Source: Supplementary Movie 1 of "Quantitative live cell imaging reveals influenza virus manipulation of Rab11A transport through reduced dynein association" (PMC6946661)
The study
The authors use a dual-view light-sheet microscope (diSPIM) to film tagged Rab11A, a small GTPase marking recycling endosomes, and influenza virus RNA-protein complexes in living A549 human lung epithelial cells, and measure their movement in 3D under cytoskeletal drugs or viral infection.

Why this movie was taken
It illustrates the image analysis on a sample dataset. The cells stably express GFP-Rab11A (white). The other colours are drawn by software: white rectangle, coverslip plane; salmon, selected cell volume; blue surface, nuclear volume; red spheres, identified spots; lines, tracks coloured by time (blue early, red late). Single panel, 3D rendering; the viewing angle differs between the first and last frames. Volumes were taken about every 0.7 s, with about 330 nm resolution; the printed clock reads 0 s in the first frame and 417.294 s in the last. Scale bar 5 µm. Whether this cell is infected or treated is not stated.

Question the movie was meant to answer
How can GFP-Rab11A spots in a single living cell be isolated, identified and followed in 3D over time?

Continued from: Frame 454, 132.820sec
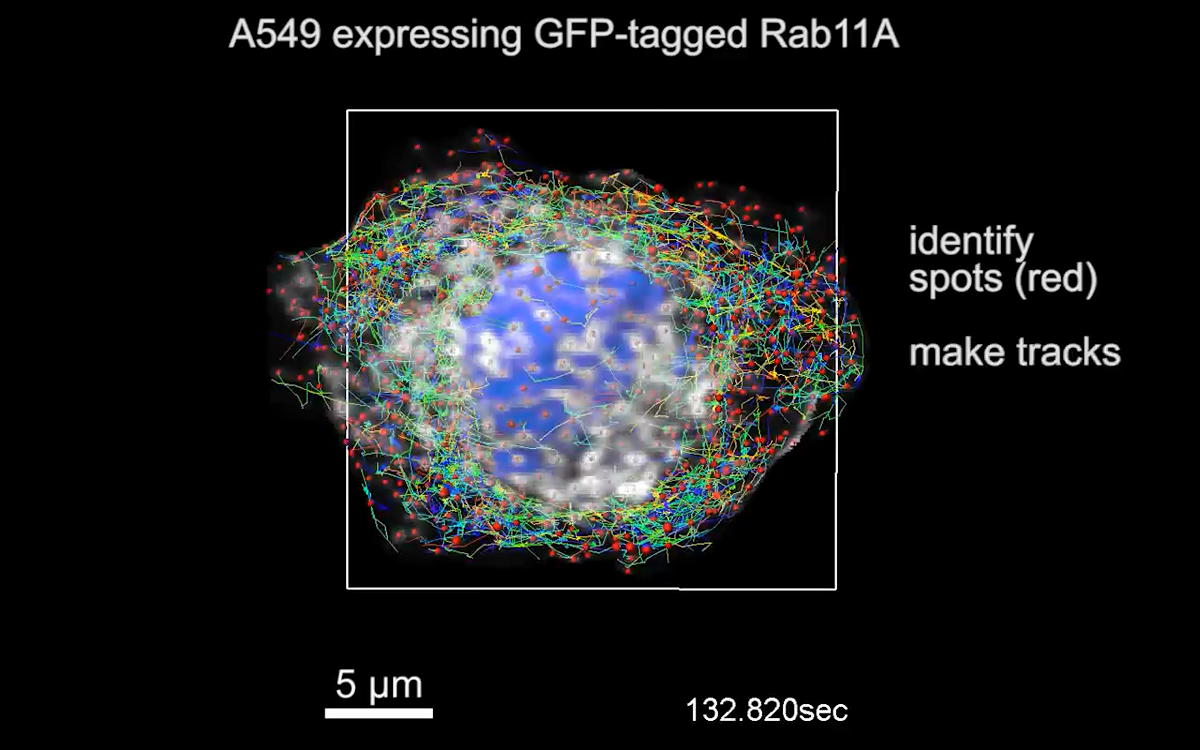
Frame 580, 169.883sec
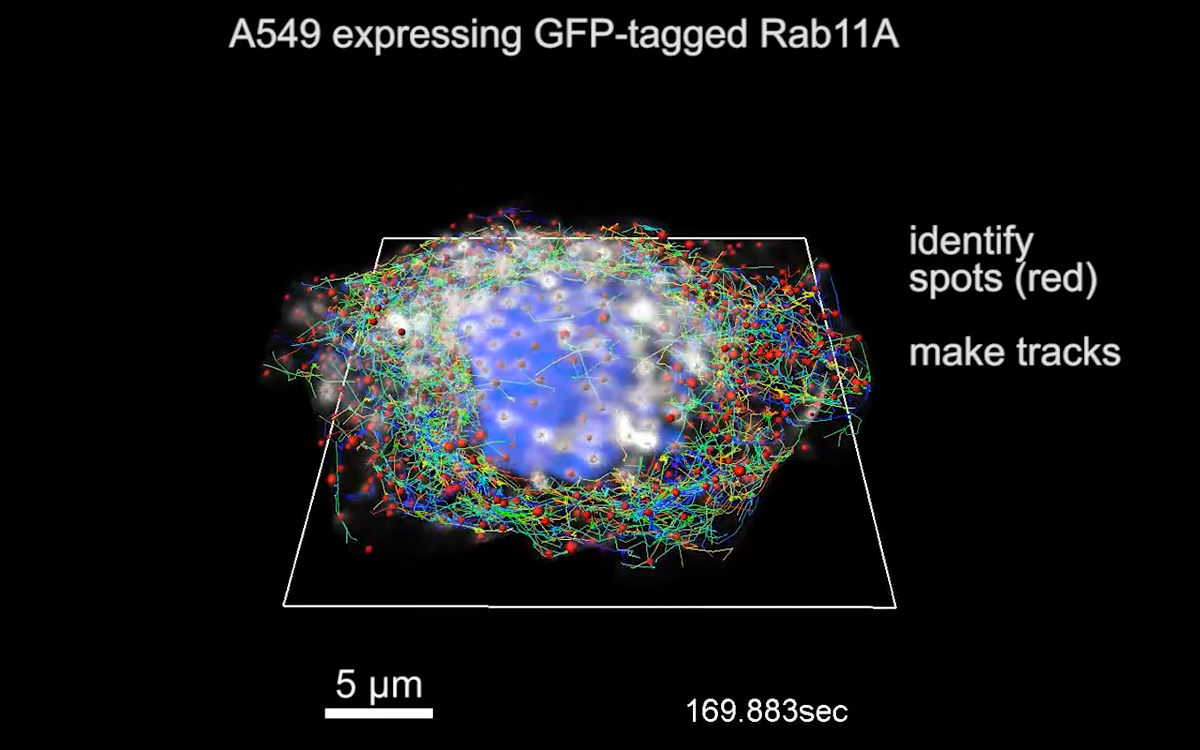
The cell's Rab11A carriers are probably spread through a cytoplasmic volume that wraps around the nucleus, not a flat ring. Over these 37 s the view tilts, so the cell's change of outline is not a shape change. The cell shifts relative to the coverslip outline as a body with height above that plane would, and paths still surround the nucleus obliquely.

The same paths persist while the spots change, supporting my reading that they summarise much of the recording. Dozens of spots remain over the nuclear surface even as more of it is exposed, so those endosomes probably lie in the thin cytoplasm above it. Few long paths cross there, which makes simple veiling a less complete explanation; these carriers may be confined, though their tracks could be short or buried in signal.

A bright body beside the nucleus, toward the sharp-edged neighbour, holds its place relative to the nucleus throughout, consistent with a tethered or clustered endosome.

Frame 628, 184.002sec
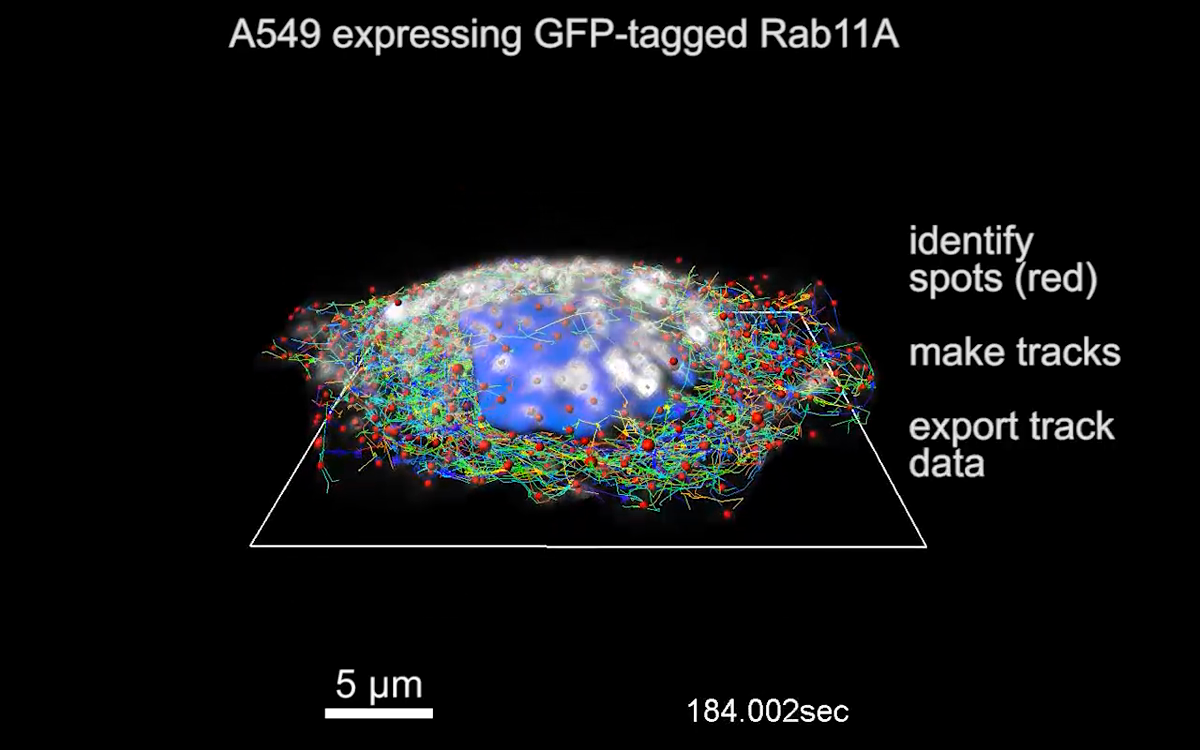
The cell's recycling system is probably arranged over a dome: Rab11A endosomes cap the nucleus, and others fill a lower skirt of cytoplasm around its base. As the view lowers toward the coverslip, the bright Rab11A signal becomes an arched cap while most visible paths stay around and below it. The cell's flattening on screen comes from this tilt, not from spreading. The nucleus is usually the thickest part of an adherent cell, so carriers passing it must also climb or descend, movement that a flat projection would underestimate.

Faint paths show through the far side of the cap, so bright signal does veil some traffic there. Over the exposed nuclear surface, however, spots still outnumber long paths. Several bright bodies around the nucleus keep their relative places for these 14 s, again favouring tethered or clustered endosomes.

The tracks are now exported, so speed, straightness and confinement can be calculated in 3D, although linking errors would carry into those values.

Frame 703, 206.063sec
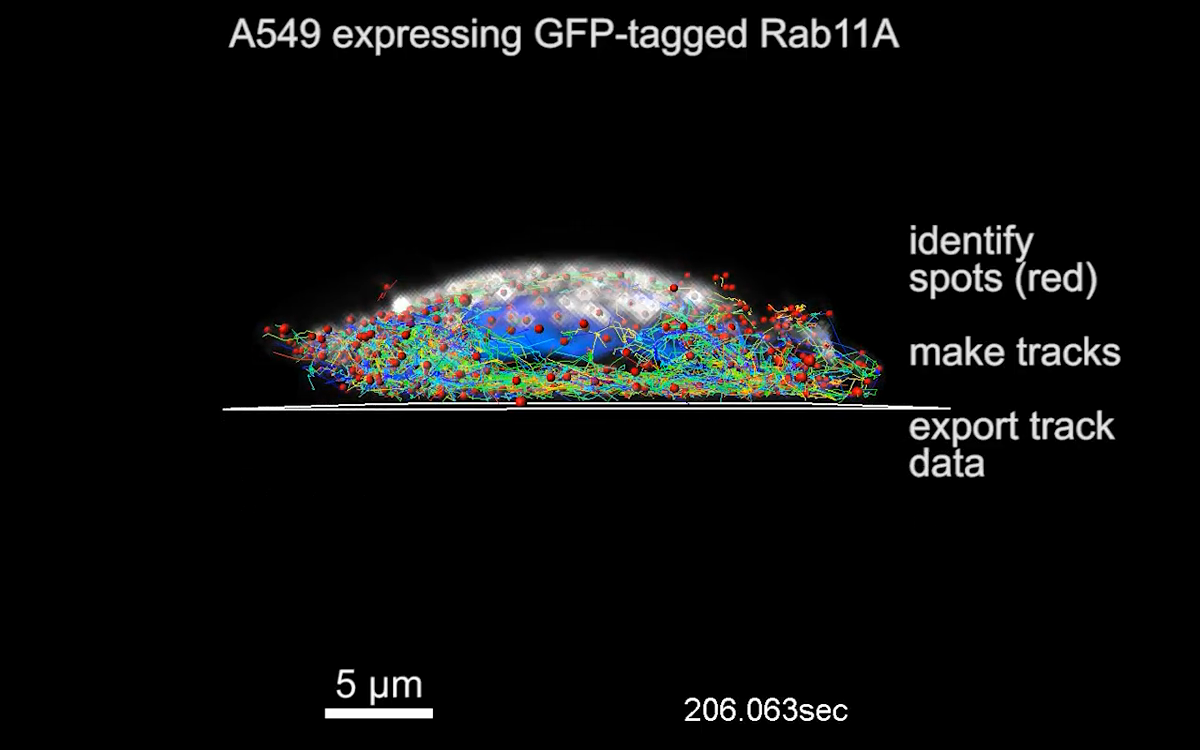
The cell seems to keep two overlapping Rab11A pools at different heights: a bright cap over the nucleus, and a lower layer of cytoplasm that carries most of the visible paths. Seen almost edge-on, the cell is a dome about 28 µm wide and 6 to 7 µm high, which supports the earlier dome reading; its flattening on screen is again the changing view.

The nucleus arches up into the cap, while many paths run nearly parallel to the coverslip below its visible lower edge. Some may pass underneath, through a basal layer the nucleus hid from above, but paths in front of it would look similar.

In polarised epithelia, Rab11A endosomes gather below the apical surface, and this cap may be a weaker version of that. Bright bodies there keep their places for 22 s, consistent with tethering or clustering. The scarcity of long paths in the cap could also reflect crowded signal that hides tracks or prevents reliable linking.

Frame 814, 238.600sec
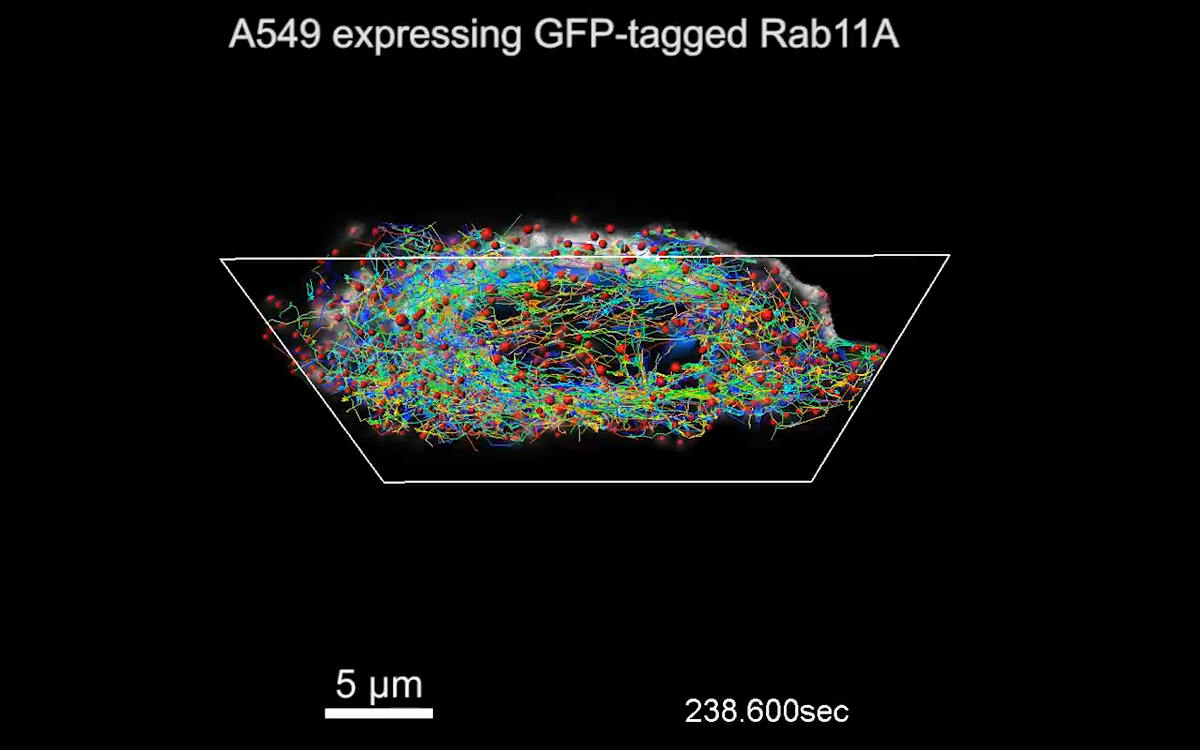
Rab11A carriers probably also travel through a thin layer of cytoplasm between the nucleus and the coverslip. The view has swung below the coverslip plane, so the cell's underside faces us and the bright cap retreats behind it; the cap has not dispersed. Many paths, several of them a few micrometres long, cross the dark area that is probably the shaded underside of the nucleus, within the denser surrounding ring. This supports passage underneath and corrects my earlier reading that few paths cross the nucleus: that holds only for its upper side.

Many of these basal paths run roughly side by side along the cell's long axis. Microtubules or basal actin bundles could guide them, while the narrow gap would restrict vertical movement; the slanted view also compresses one direction and exaggerates alignment. Dim surroundings probably make linking easier here than in the crowded cap, so the contrast between the two need not be a difference in motility.

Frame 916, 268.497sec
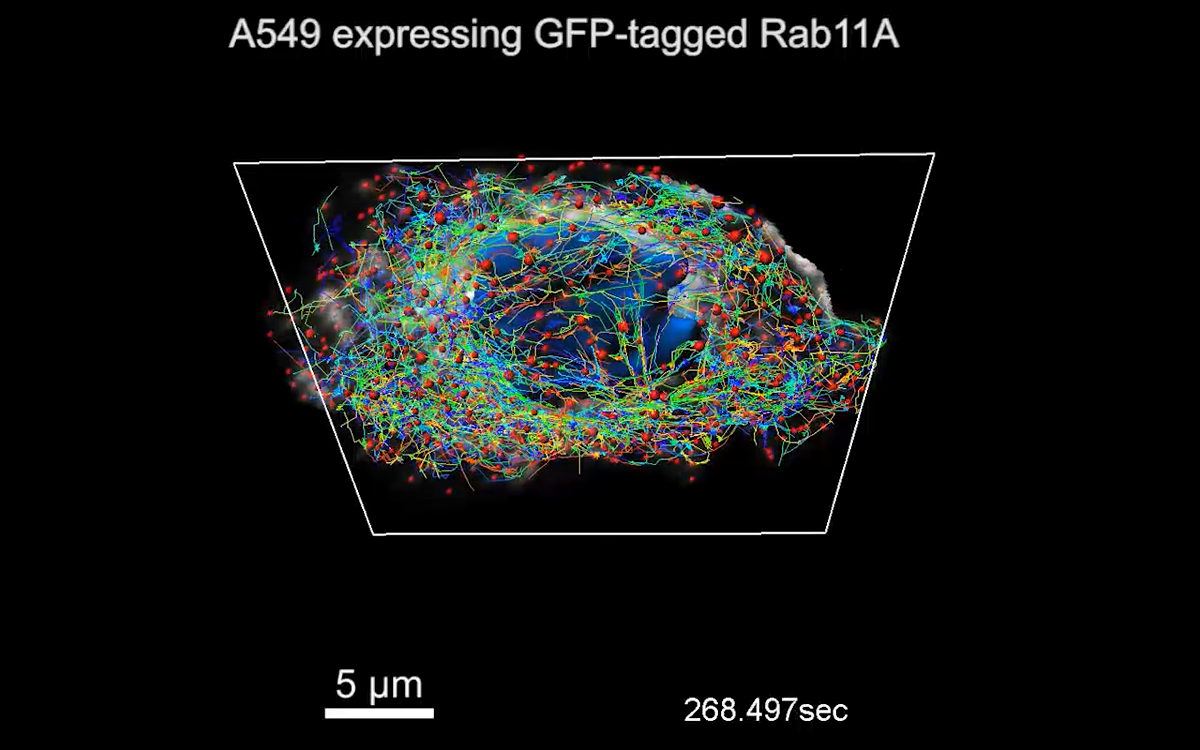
Rab11A carriers probably use several routes through the thin cytoplasm beneath the nucleus. As the view turns more squarely onto the cell's underside, the nuclear surface emerges in the formerly dark area, supporting the idea that this was its shaded base. Paths several micrometres long still lie across it, so passage underneath now looks more likely.

Their directions are more varied than I described: some follow the cell's long axis, but others cross it, and several converge like a fan at one edge of the nucleus. The earlier parallel alignment was therefore partly a product of the slanted view. Early, middle and late paths lie close together in the fan, as expected if vesicles reuse lasting tracks, perhaps microtubules, although no cytoskeleton is labelled.

Paths are sparser here than in the surrounding ring, probably because this layer is thinner and holds fewer carriers. The cell's apparent broadening is the changing view, and the path network itself keeps its pattern, as a summary of the recording should.

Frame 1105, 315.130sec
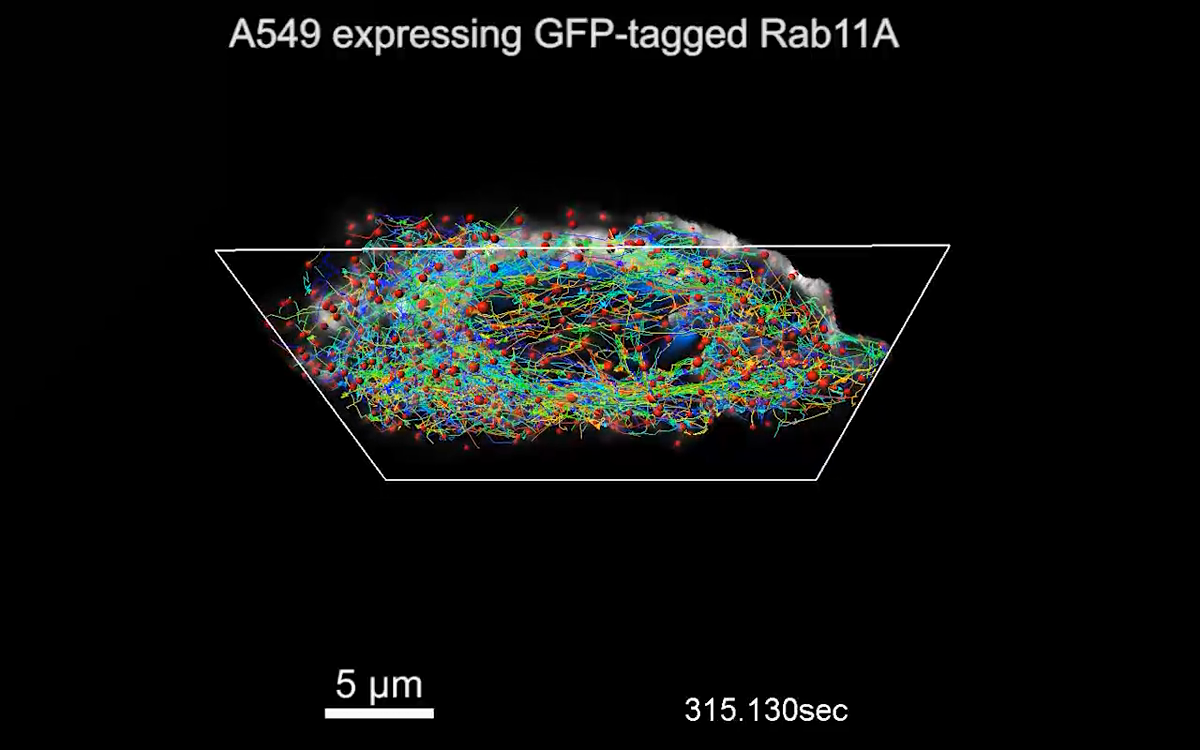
The cell keeps Rab11A carriers in the thin layer beneath its nucleus throughout these 47 s. Spots appear across the nuclear underside in every view and change arrangement, so the layer holds endosomes now, not just in the summarised paths. The opaque nuclear surface should hide carriers above it, which favours a basal position.

The fan of paths keeps its form until the view swings back toward edge-on, when paths again look nearly parallel. That supports my correction that slant exaggerates alignment. The cell's late flattening is likewise the view, and the bright cap reappears beyond the nucleus, as two pools at different heights should.

A bright Rab11A mass sits in a notch at the nuclear edge for at least 40 s. In many cells the centrosome and recycling compartment occupy such a dent, but a nuclear outline drawn from missing GFP would show a notch wherever signal is bright, and no centrosome is marked.

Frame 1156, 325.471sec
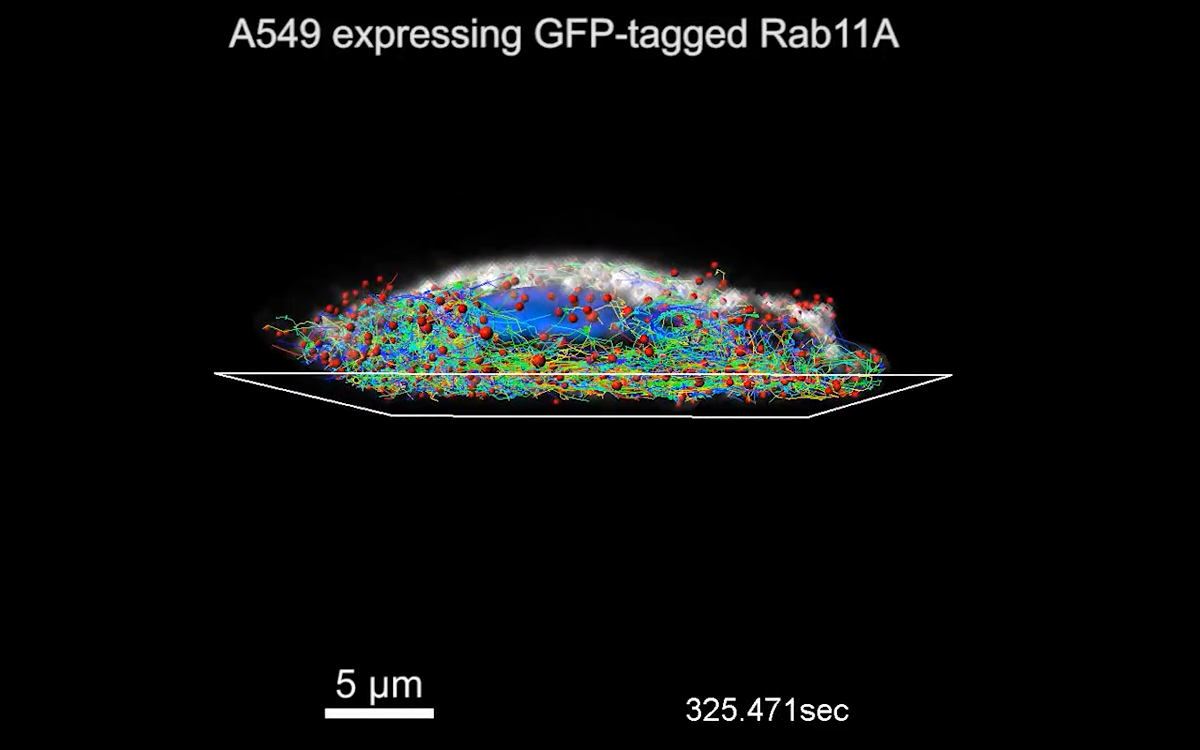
The cell's Rab11A routes beneath the nucleus look like a shallow basal layer. As the view drops to edge-on, the paths that crossed the nuclear underside collapse into a dense band under it. The nuclear flank emerges above with many spots but few long paths, as expected if those routes lie below the nucleus, not in front of it. The dome again measures about 28 by 6 to 7 µm, so its flattening is only the view. The bright cap still arches over the nucleus, while spots shift between views about 2 s apart, although rotation accounts for part of that.

Late-coloured paths seem commoner in this basal band, and early and middle ones on the upper flanks, which qualifies my note that times intermingle throughout. Carriers may have shifted toward the base, but slow vertical drift of the cell, bleaching that changes which spots are detected, or drawing order could give the same gradient.

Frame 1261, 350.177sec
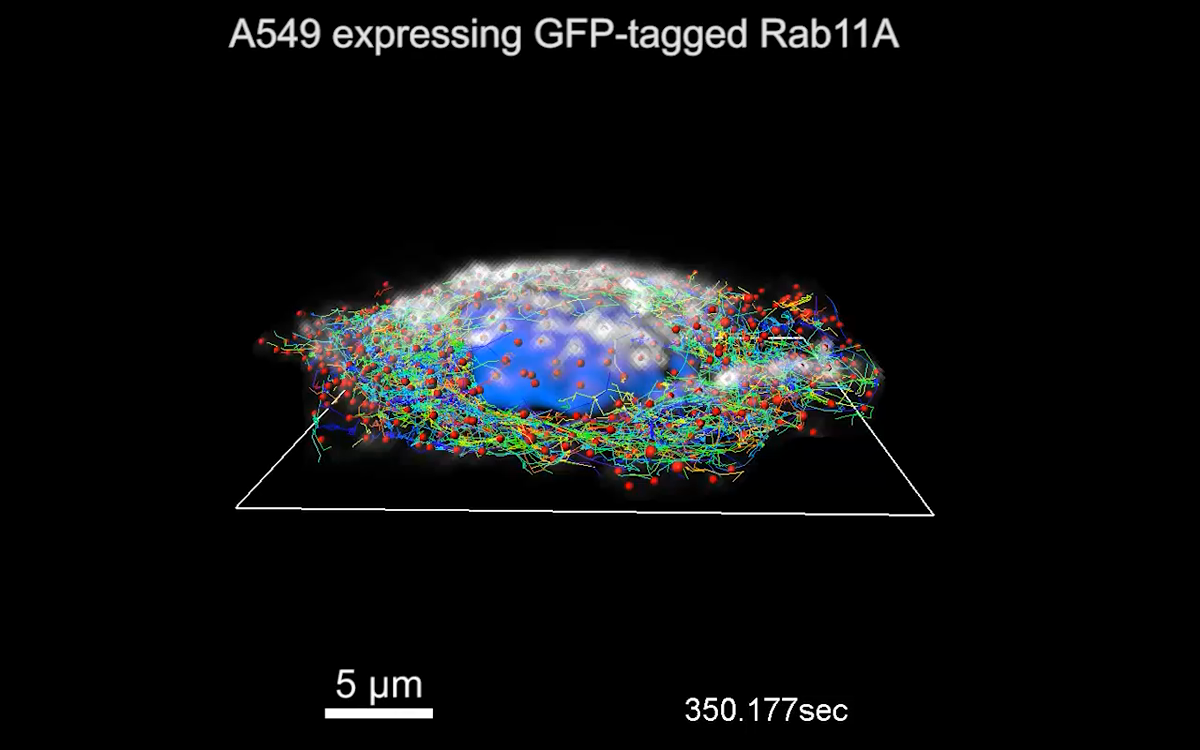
The cell keeps a dense population of Rab11A endosomes over its nucleus while most long paths skirt the nuclear base. As the view climbs back above the coverslip, the nuclear flank opens out and the basal paths slip behind or below it, as expected for routes under the nucleus. Spots dot the exposed flank with few long paths. One exception, a star of short spokes near its lower edge, could be a carrier reversing in place or mislinked neighbours.

Several bright bodies over the nucleus, and a bright strip running from it toward the cell edge, keep their relative places for about 20 s, so this part of the cap probably holds tethered or clustered endosomes. Curved paths also show through the cap beyond, so the cap is not motionless and veiling explains part of its apparent scarcity of paths.

Early paths now appear at the basal rim too, and middle-to-late ones in the cap, which weakens my suggestion of a shift toward the base.

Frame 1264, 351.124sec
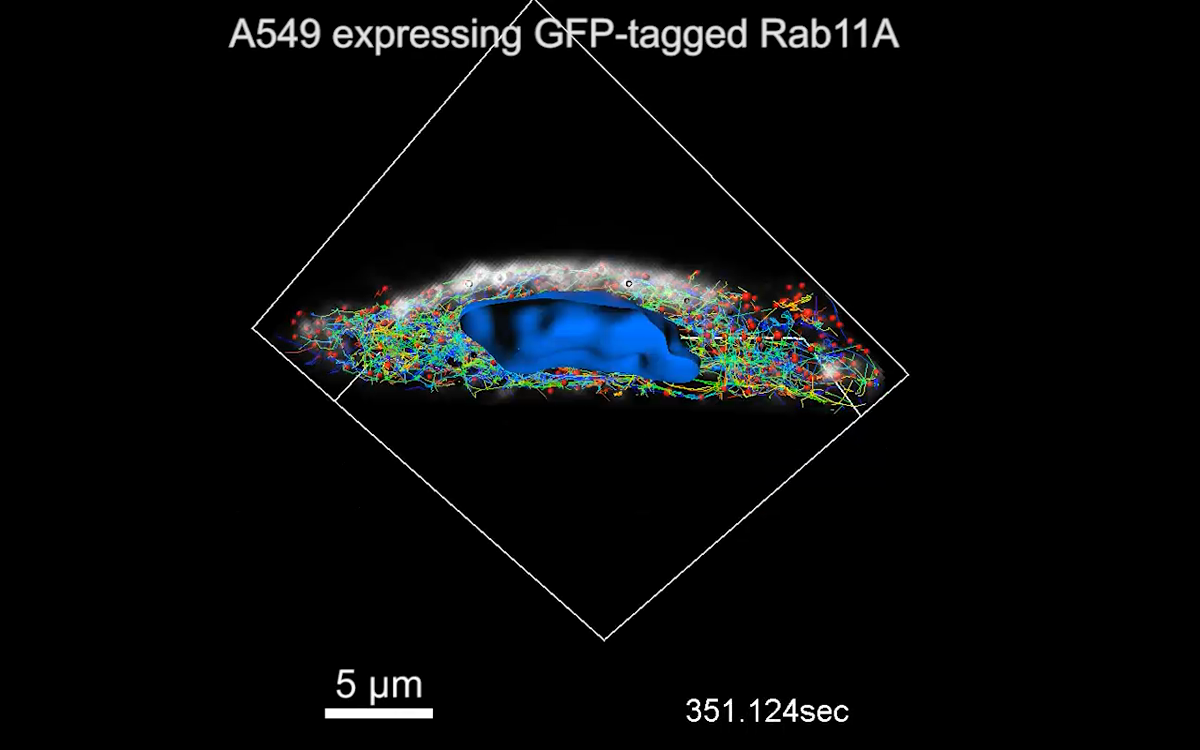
Rab11A carriers do travel through a thin sleeve of cytoplasm beneath the nucleus. The near part of the cell has been digitally cut away, so its apparent thinning within a second is not a shape change. At the cut, paths and spots fill a gap of roughly 0.5 to 1 µm between the nuclear base and the cell's underside. With the paths in front gone, and those behind appearing higher in this view, these must be basal. Several smooth paths sweep out from under the nuclear lobe into the side cytoplasm, as guidance by microtubules would produce.

The exposed nuclear interior, about 11 by 4 µm, contains no spots or paths, as expected for membrane-bound carriers. The study's description says the nuclear volume was cropped, however, so its emptiness is not independent proof. Beside it, paths seem to fill most of the cell's height, so my "lower layer" was too simple: the nucleus probably squeezes one continuous network into thin layers above and below, with the bright cap on top.

